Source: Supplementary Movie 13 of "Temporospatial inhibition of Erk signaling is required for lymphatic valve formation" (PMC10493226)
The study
The authors use zebrafish larvae, including mutants, to ask how Ephrin-Eph and Erk signalling act in the development of lymphatic vessels and their valves. ephb4b encodes an Eph receptor.

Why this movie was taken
It compares blood cell movement around one lymphovenous valve (LVV), at the junction of the facial collecting lymphatic vessel (FCLV) and a head vein, the primary head sinus (PHS). Live confocal imaging; top panel wild type, bottom panel ephb4b(tsu25) mutant, both labelled 4 dpf (days post-fertilization). Green is gata2a:EGFP, which marks valve cells; red is gata1:DsRed, which marks red blood cells. Blood and lymph can also autofluoresce in the red channel. The FCLV-PHS LVV is labelled in the top panel and the PHS in both; a yellow arrow in the bottom panel is not explained. Each panel has its own clock (h:min:s): the top reads 7.3 s in the first frame and 11.7 s in the last, the bottom 0 and 14.5 s. Scale bars 30 µm, drawn at slightly different lengths.

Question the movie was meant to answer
Where do red blood cells move around the PHS and the FCLV-PHS junction, and how do the two genotypes compare?

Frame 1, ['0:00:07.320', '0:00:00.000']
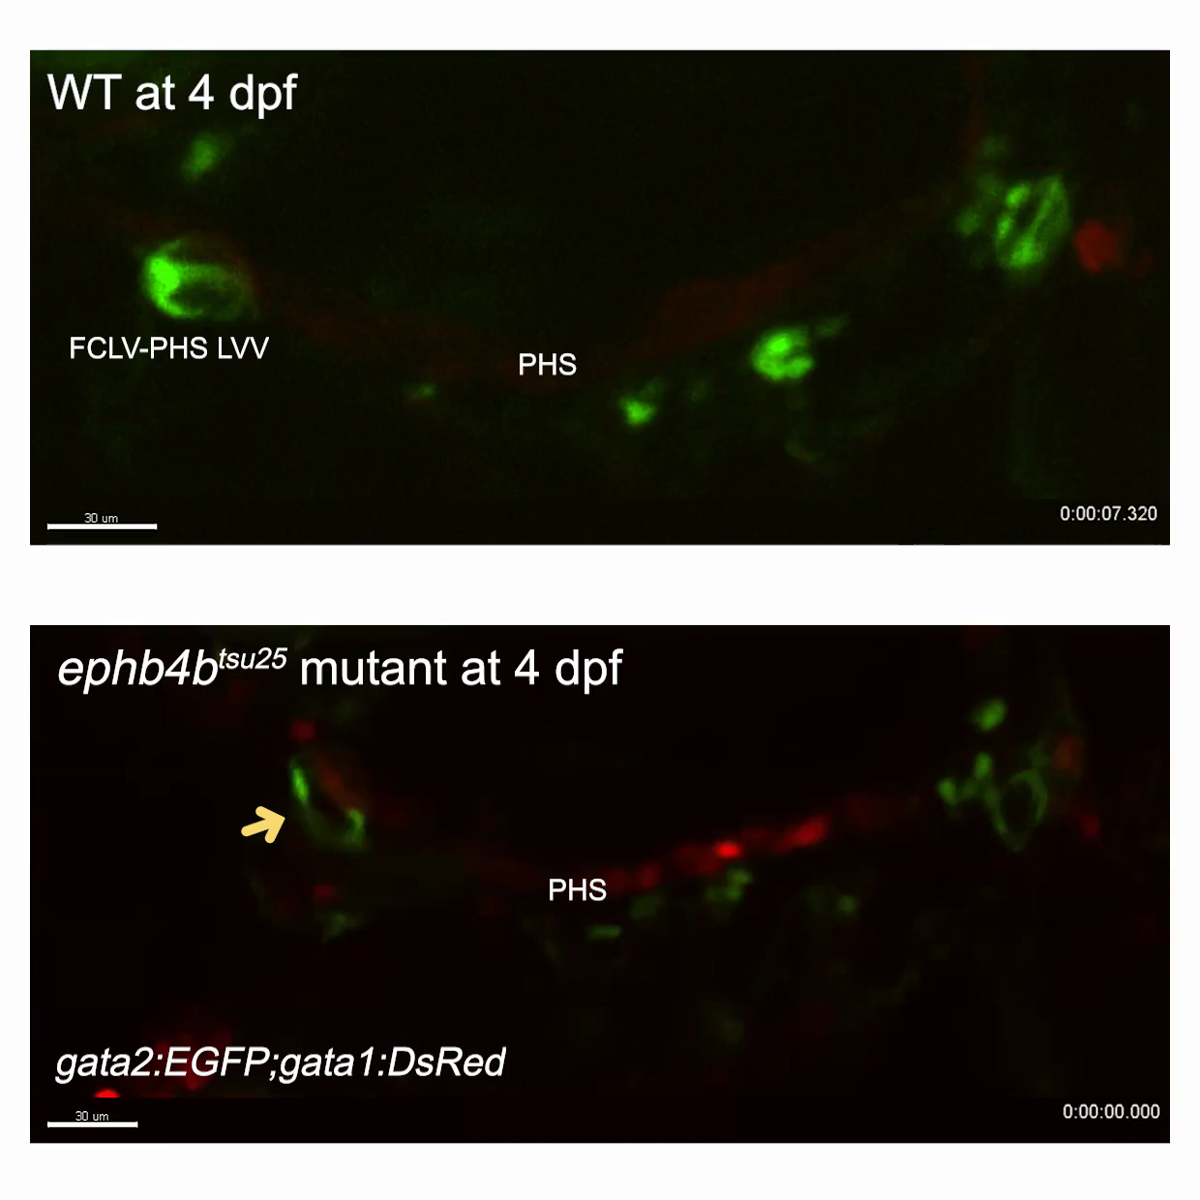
The lymphovenous valve is the one-way gate where the facial collecting lymphatic (FCLV) empties into a head vein, the primary head sinus (PHS). Valve endothelial cells, known from other work to express high Gata2, form leaflets that let lymph out while keeping venous blood, with its red cells, from flowing back. EphB4 and ephrin-B2 help build such valves in mammals, so the test here is whether losing ephb4b lets red cells cross the junction.

In wild type, the gata2a:EGFP valve cells make a thick, curved cup at the FCLV-PHS junction. The PHS beside it carries only a faint, smooth gata1:DsRed-channel band, either fast-moving cells blurred together or plasma autofluorescence, and I see no distinct red cell within the cup.

In the ephb4b mutant, the valve cells form a thinner, more open arc, which could mean poorly formed leaflets or just a different optical plane. Red cells line the PHS as a beaded file, some signal lies against the arc, and a small DsRed spot sits beyond it within a faint EGFP outline, possibly the lymphatic side. One still cannot show whether that cell passed the valve or lies in another vessel, and signal strength is not comparable between panels. Only its path over the coming seconds can suggest reflux.

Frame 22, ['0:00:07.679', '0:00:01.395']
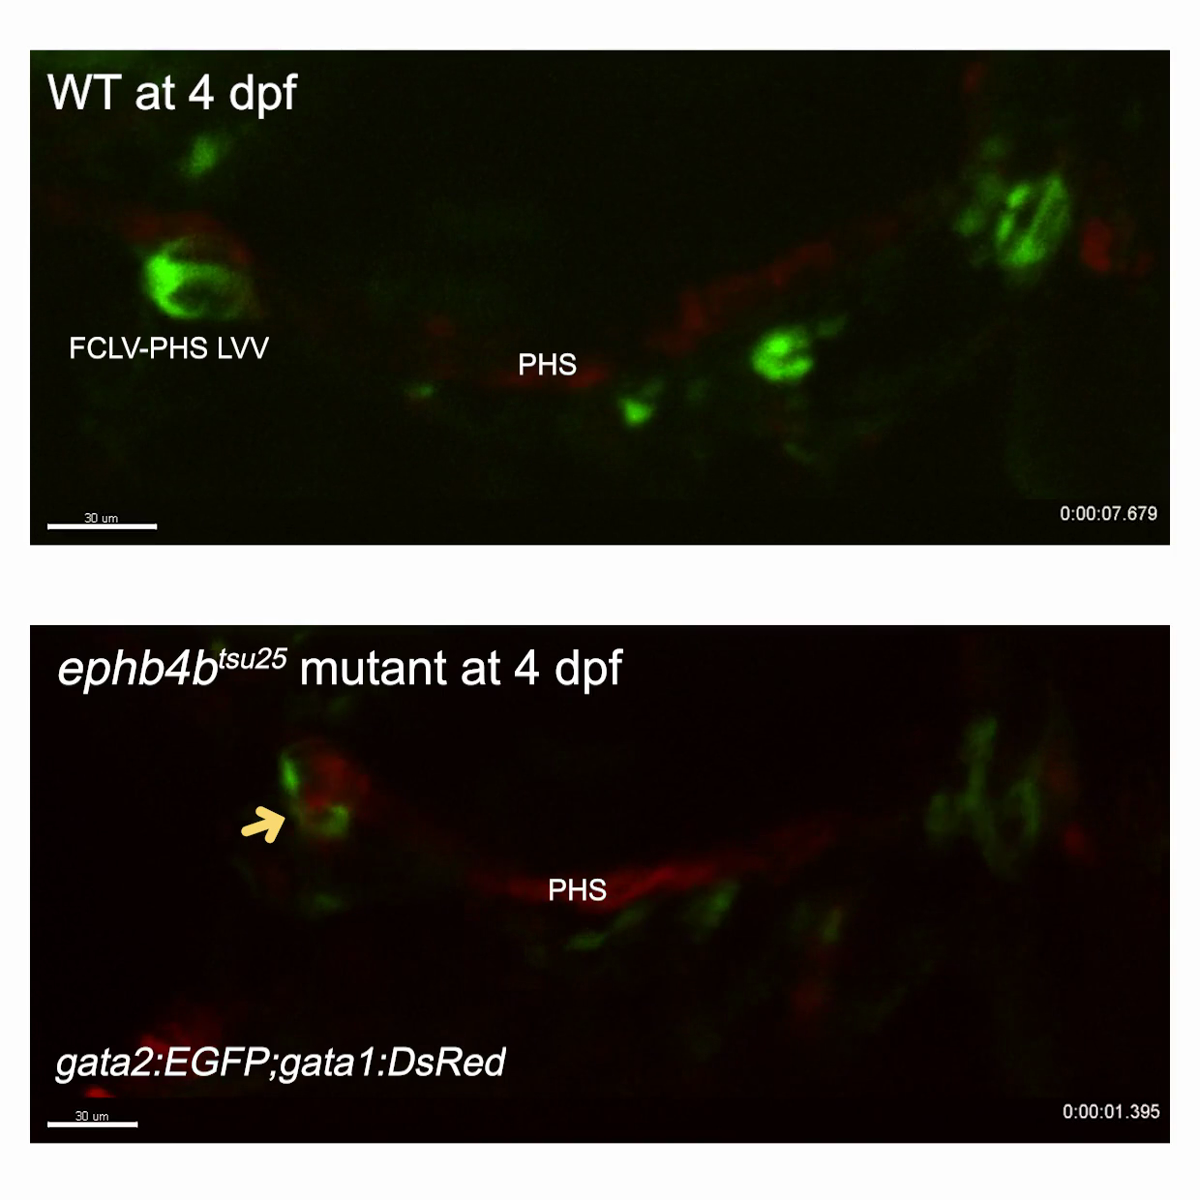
In the ephb4b mutant, red cells repeatedly enter the space bounded by the valve cells, as expected if the leaflets fail to hold back venous blood. A bright, elongated DsRed cell lies between the valve cells at 0.46 s, and a compact one of similar brightness lies about 24 µm away in the pocket beyond the arc at 0.53 s. It could be one cell swept through the valve, but only one step links the two positions, and the pocket cell is gone by 0.60 s. Weaker signal returns there from about 0.9 s while DsRed shifts and swirls in the hollow. This strengthens the case for reflux, though another vessel could supply that pocket. The pocket's outline and the arc jerk repeatedly by several micrometres, and at the end every EGFP structure shifts, so tissue movement or focus explains part of the arc's changing shape.

In wild type, the PHS band breaks into changing patches, favouring passing blood cells over plasma autofluorescence alone. These skirt the venous side of the cup without clearly filling it, although only 0.36 s has elapsed there, giving less opportunity to catch a crossing.

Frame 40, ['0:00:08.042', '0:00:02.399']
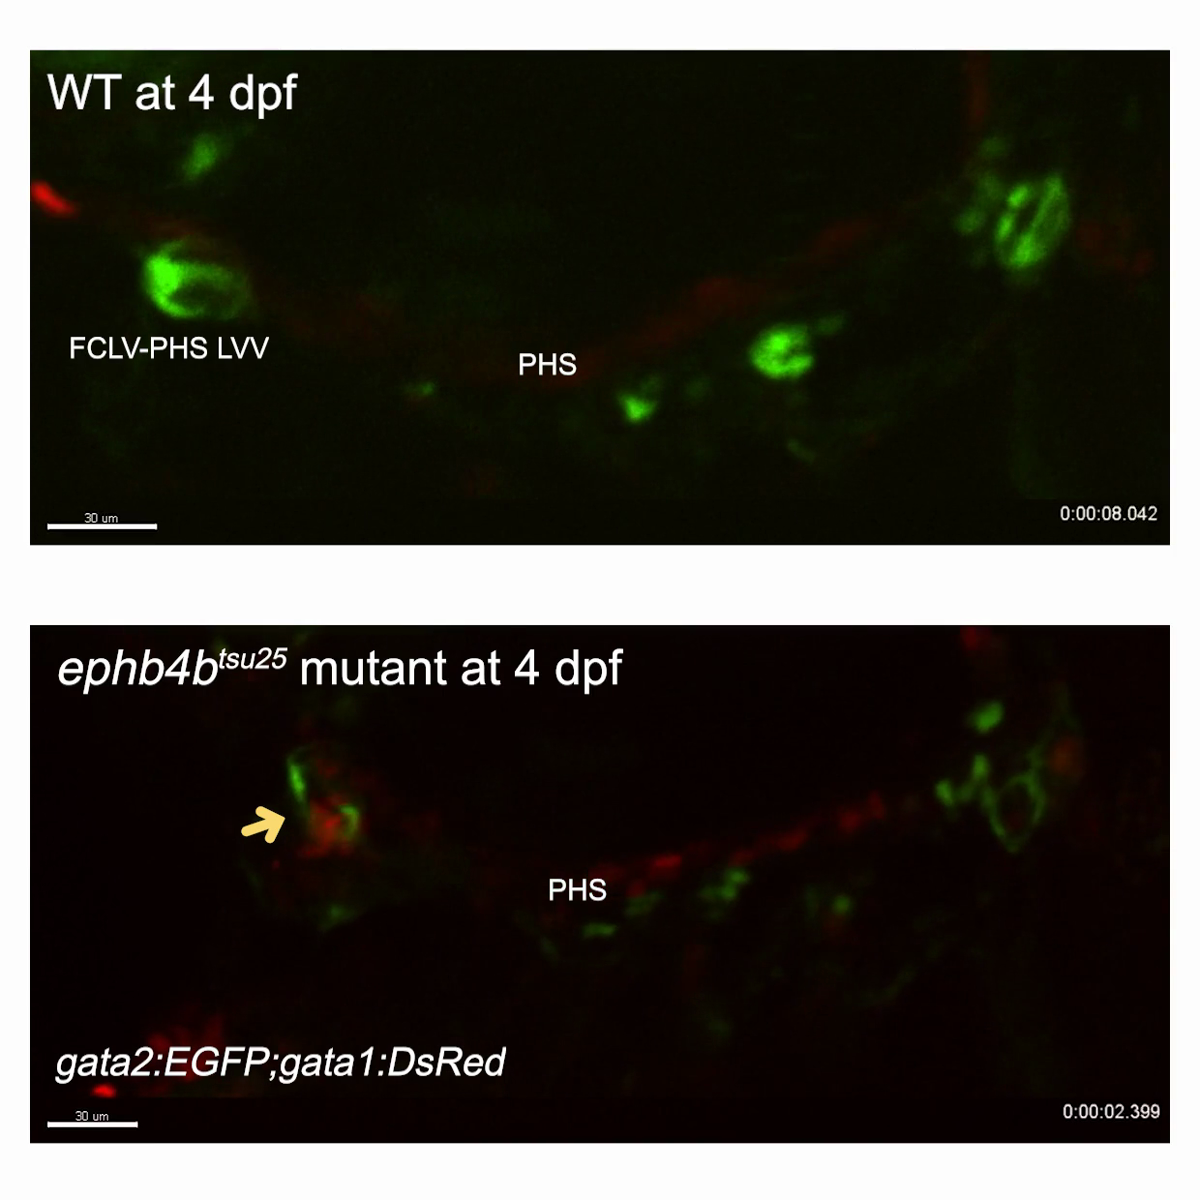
In the ephb4b mutant, red cells now sit in the opening between the valve cells, the strongest sign so far that the valve is failing to exclude venous blood. The EGFP arc I described earlier resolves as two separate strips with a gap. A bright DsRed cell lies at that gap at about 1.5-1.75 s, with another above it in the hollow. One then appears at the top of the hollow at 1.90 s and about 11 µm lower, in its middle, 0.07 s later, probably the same cell moving toward the gap. By 2.4 s, DsRed fills the gap and spills just past it. Cells could be rocking to and fro with the pulse, but tissue shifts through the focal plane prevent me from following one all the way through. In the PHS, red cells continue as a file.

In wild type, the valve cup holds its shape and stays free of distinct red cells over a further 0.36 s. One bright, elongated cell appears in the vessel beyond the cup, not inside it.

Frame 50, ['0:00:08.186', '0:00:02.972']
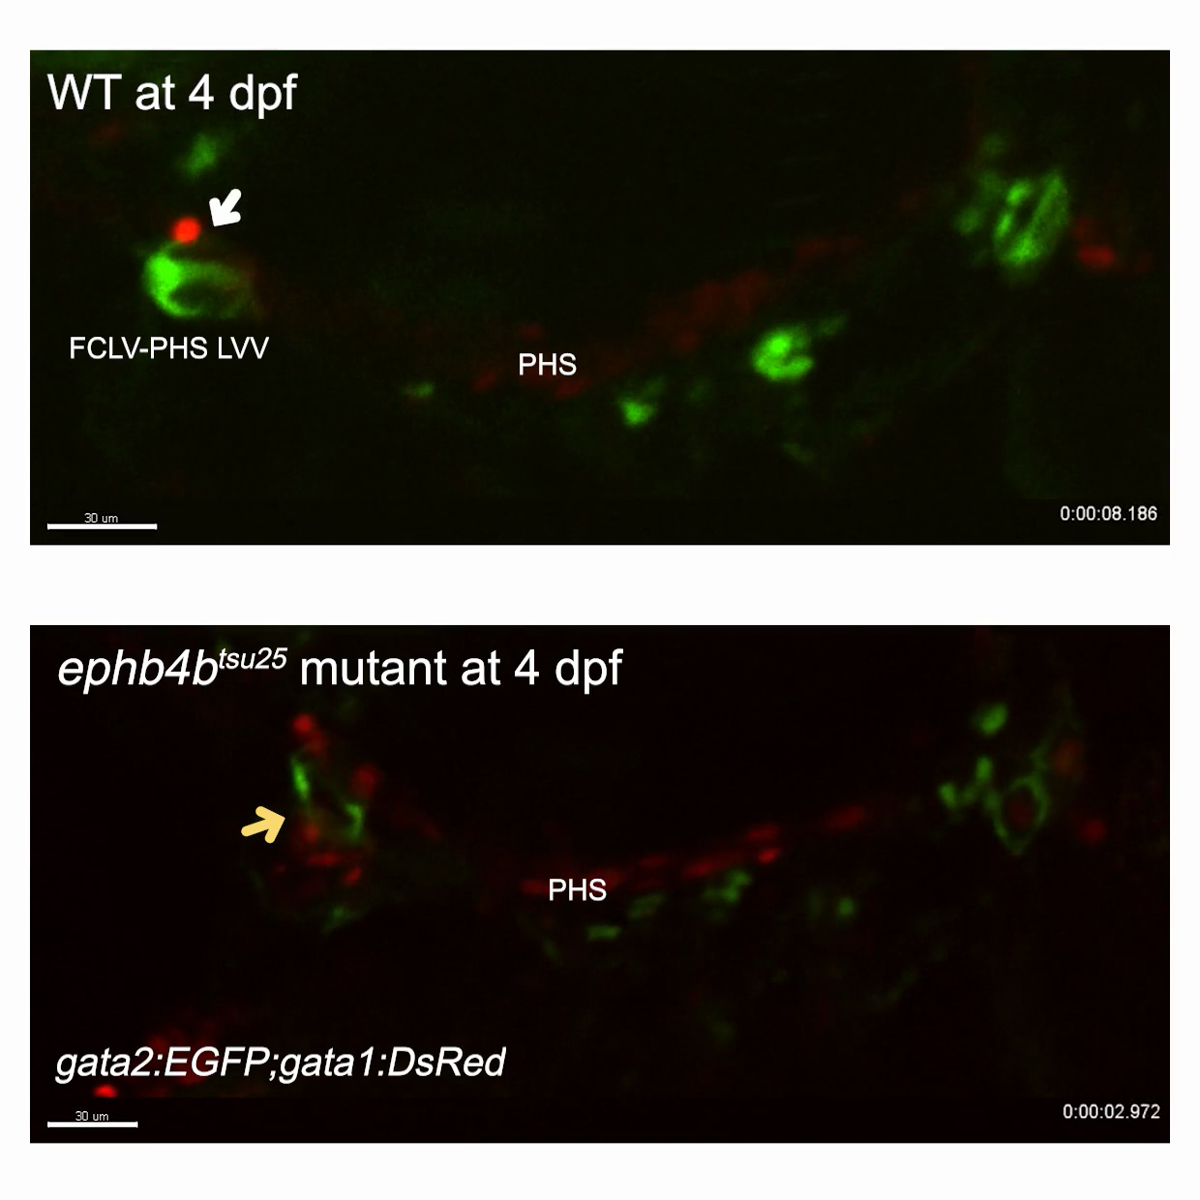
In the ephb4b mutant, red cells now collect on the far side of the valve, which makes reflux into the lymphatic more likely. By 2.6 s, several distinct DsRed cells occupy the pocket past the gap, bounded by the faint EGFP outline that is probably the FCLV. They hold nearly the same places to 2.97 s, while others sit above and beside the valve strips. Their number and persistence are hard to explain by one stray cell, although none was followed through the gap, and they came into view just after the tissue briefly lost focus at 2.5 s.

In wild type, the cell marked by the newly added white arrow skirts the valve instead of entering it. If it is the same cell, it covered about 30 µm in 0.07 s, then slowed and rounded up against the cup's outer rim, advancing about 8 µm in the next 0.07 s. The vessel I placed "beyond the cup" is therefore probably venous, continuous with the PHS. The cup's hollow stays free of red cells.

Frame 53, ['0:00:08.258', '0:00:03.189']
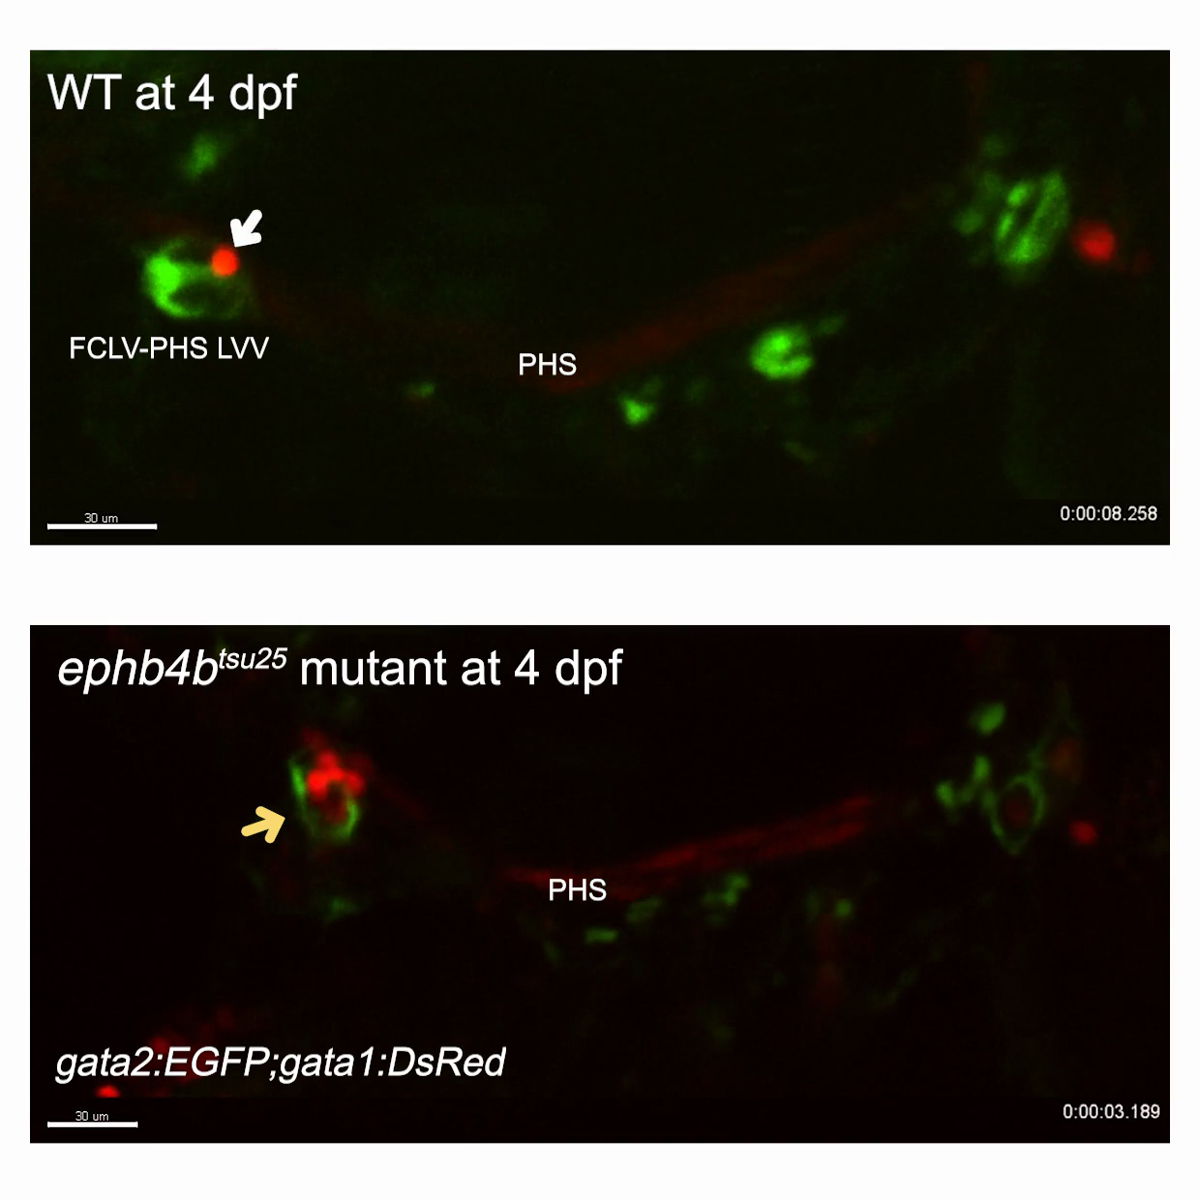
In the ephb4b mutant, red cells crowd into the hollow between the valve cells while the pocket beyond them abruptly empties. The pocket's cells keep their places until 3.12 s and are gone at 3.19 s, just as the PHS file smears into streaks, probably a faster phase of the heartbeat. In the same step the pocket's EGFP outline jerks about 4 µm toward the valve and the two EGFP strips draw into a nearly closed cup, while the EGFP ring at the far end of the PHS shifts only about 1 µm. The movement is therefore mostly local. One reading is that the pocket is squeezed and its cells are pushed back into the hollow; lymph in the zebrafish face is known to be moved by nearby muscle and skeleton (PMC9299638). Another is that the pocket simply tipped out of the imaging plane. I cannot follow a cell through the gap.

In wild type, the arrowed cell moves about 14 µm in 0.07 s along the cup's outer rim toward its PHS-facing end. It now overlaps the rim, but the hollow stays clear, which fits a cell travelling past a competent valve toward the PHS, where blood has also blurred into a smooth stream.

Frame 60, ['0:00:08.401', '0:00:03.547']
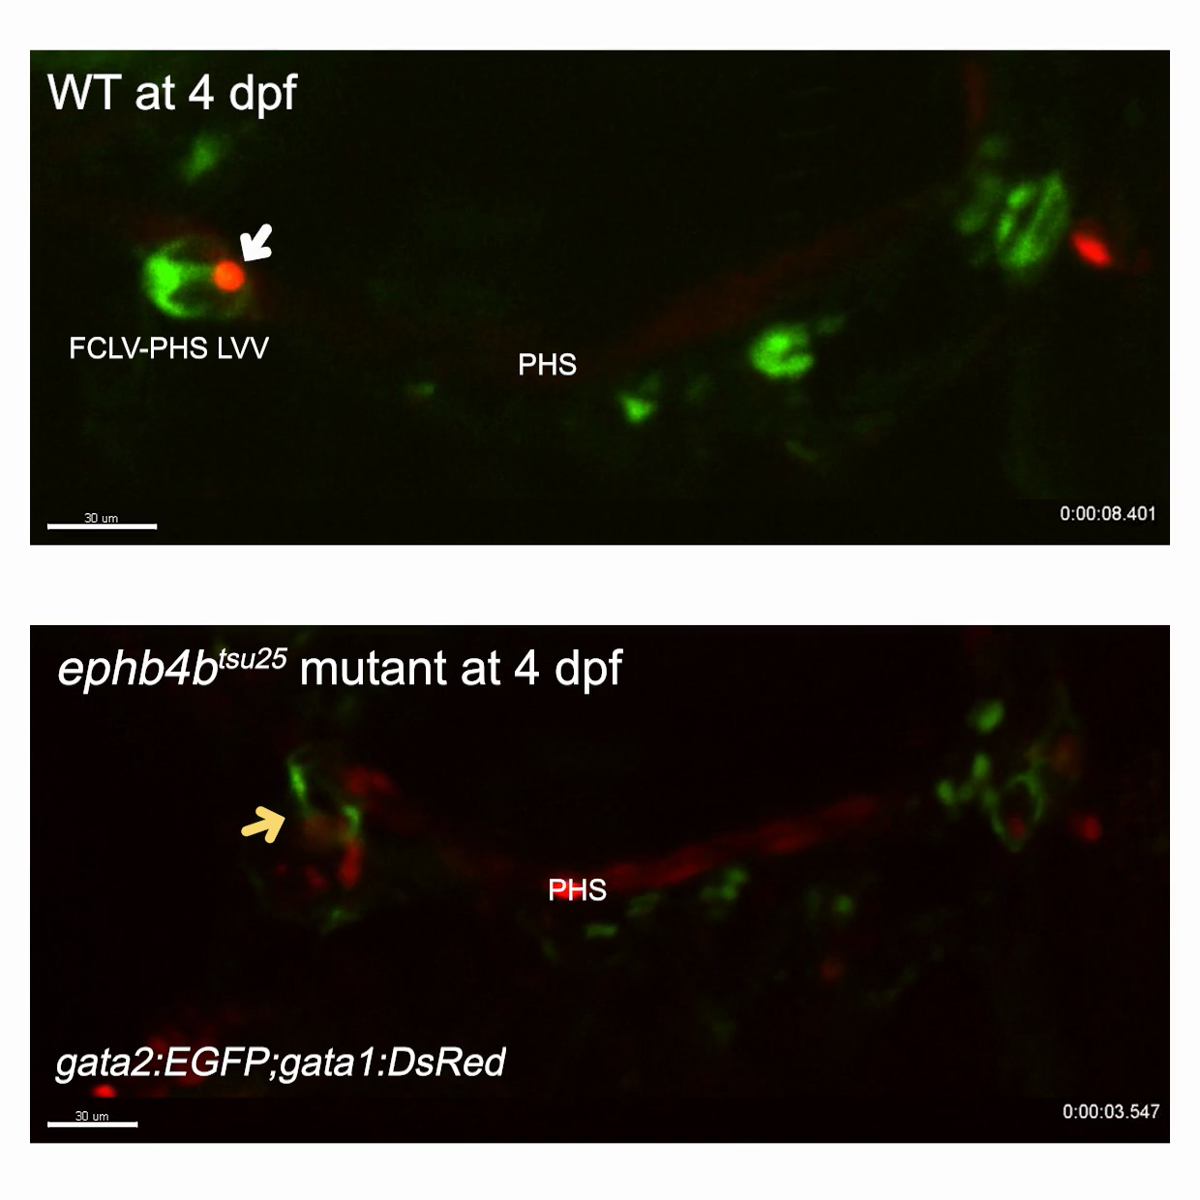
In the ephb4b mutant, red cells leave the hollow and reappear beyond the valve, the reverse of the last interval. By 3.26 s, DsRed extends from the hollow into the pocket. At 3.33 s the pocket empties and the strips close into a cup again for a single time point. By 3.40 s distinct cells lie in the pocket, including an elongated one along a valve strip, and they remain at 3.55 s as the hollow clears. This second emptying comes with a shift of EGFP structures all along the PHS by about 3 µm, so tissue or focus movement explains at least part of it. Two emptyings only 0.14 s apart are also too close to be successive heartbeats. The pocket's cells do lie in different places from those at 3.12 s, so some were really exchanged or moved. No single cell can be followed through the gap.

The PHS shows its flow direction: a bright cell beside the valve at 3.40 s appears progressively farther along the vein, probably the same cell covering roughly 30 µm per 0.07 s. Blood therefore streams away from the junction while other cells linger behind the valve.

In wild type, the arrowed cell slows, advancing only about 4 µm in 0.14 s. It now sits at the cup's PHS-facing mouth, so my "travelling past" reading was premature, but it has not filled the hollow.

